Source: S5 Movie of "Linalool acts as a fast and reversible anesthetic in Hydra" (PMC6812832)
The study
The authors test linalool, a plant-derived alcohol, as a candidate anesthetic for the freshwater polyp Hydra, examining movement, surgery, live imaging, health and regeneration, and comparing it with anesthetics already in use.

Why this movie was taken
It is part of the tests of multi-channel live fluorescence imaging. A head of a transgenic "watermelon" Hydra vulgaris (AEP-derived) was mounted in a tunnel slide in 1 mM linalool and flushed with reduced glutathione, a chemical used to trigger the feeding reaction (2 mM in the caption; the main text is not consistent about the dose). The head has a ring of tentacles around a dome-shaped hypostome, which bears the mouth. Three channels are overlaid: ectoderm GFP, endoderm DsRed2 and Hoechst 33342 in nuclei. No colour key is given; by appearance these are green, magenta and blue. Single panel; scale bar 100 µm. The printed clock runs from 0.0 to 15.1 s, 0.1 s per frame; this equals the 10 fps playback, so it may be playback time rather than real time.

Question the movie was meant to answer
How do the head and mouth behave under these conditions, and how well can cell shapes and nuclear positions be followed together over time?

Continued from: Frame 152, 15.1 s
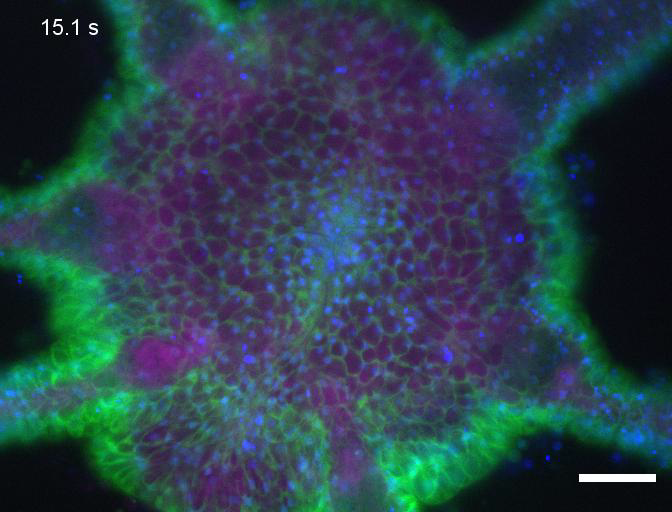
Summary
A Hydra head is two muscular epithelia, GFP-labelled ectoderm over DsRed2-labelled endoderm. From other work, opposing muscle processes in the two layers shorten and lengthen tentacles, and radial contraction parts the sealed mouth. Here, in linalool and glutathione, the tentacles moved but the mouth stayed closed. One tentacle base folded sharply at 3.3–3.8 s, stayed folded to 4.3 s and recovered only about a third of its bend by 5.7 s; stretched dome cells became more compact sooner, by about 4.1 s. From about 7.4 s, a tentacle thickened, its nuclei crowded and creases formed; it slimmed by 8.6 s. The close-set pair did likewise at 8.3–10.1 s, and further rounds followed to 15.1 s, sometimes alternating, sometimes overlapping. Ectodermal muscle shortening under local control is the likeliest cause, though shaft rolling, bending out of plane or flow may contribute. The GFP-rich mouth site repeatedly narrowed and broadened around a seam without splitting. Clock times are probably playback times.

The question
Partly. For behaviour, the mouth remains closed from 0.0 to 15.1 s, with only its seam changing (compare 5.7, 9.1 and 11.5 s), while the tentacles keep bending and probably contracting (7.4–8.6, 8.3–10.1 and 10.6–11.7 s). Linalool therefore did not immobilise this head. In the study's companion calcium movie (S6), a head in 1 mM linalool and 2 mM glutathione did open its mouth, visibly by about 76 s on a clock of 0.82 s per frame. Linalool alone therefore need not keep the mouth shut; this head may have responded later, weakly or not at all. For tracking, many dome outlines and nuclei can be followed together between close frames (5.7, 11.5, 15.1 s). Fast bends put GFP and Hoechst visibly out of register (3.4 s), DsRed2 fades by nearly half while GFP holds, and crowded tentacle nuclei, focus shifts and overlap at the mouth limit this further, so whole-head tracking is not shown.

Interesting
1. The mouth site keeps an elongated seam in nearly the same orientation, faint at 0.0 s, clear by 3.8 s and still present at 15.1 s. The head may have a preferred folding or opening line, or mounting may compress it. Low confidence. Rotate the mount, then compare seam direction with later openings.

2. Tentacles both alternate and overlap in apparent shortening (one relaxing at 8.1–8.6 s as the opposite pair broadens from 8.3 s; both flanks together at 10.6–11.5 s). Each may have its own contraction trigger, weakly coupled through the nerve net. In the companion calcium movie, tentacles also light up at different times. Moderate confidence in local control, low in coupling. Image calcium in neurons and ectodermal muscle, with and without linalool, glutathione and flow.

3. Loose Hoechst-positive bodies appear beside one flank (one at about 4.3 s, a cluster at a tentacle base by 7.1 s) and then stay nearly in place to 15.1 s while tentacles swing beside them. They could be shed cells, expelled nematocytes, microbes or debris, and their steadiness argues against a strong current unless they are stuck. Moderate confidence in the increase, low in identity. Use nematocyte and viability markers, and compare untreated heads.

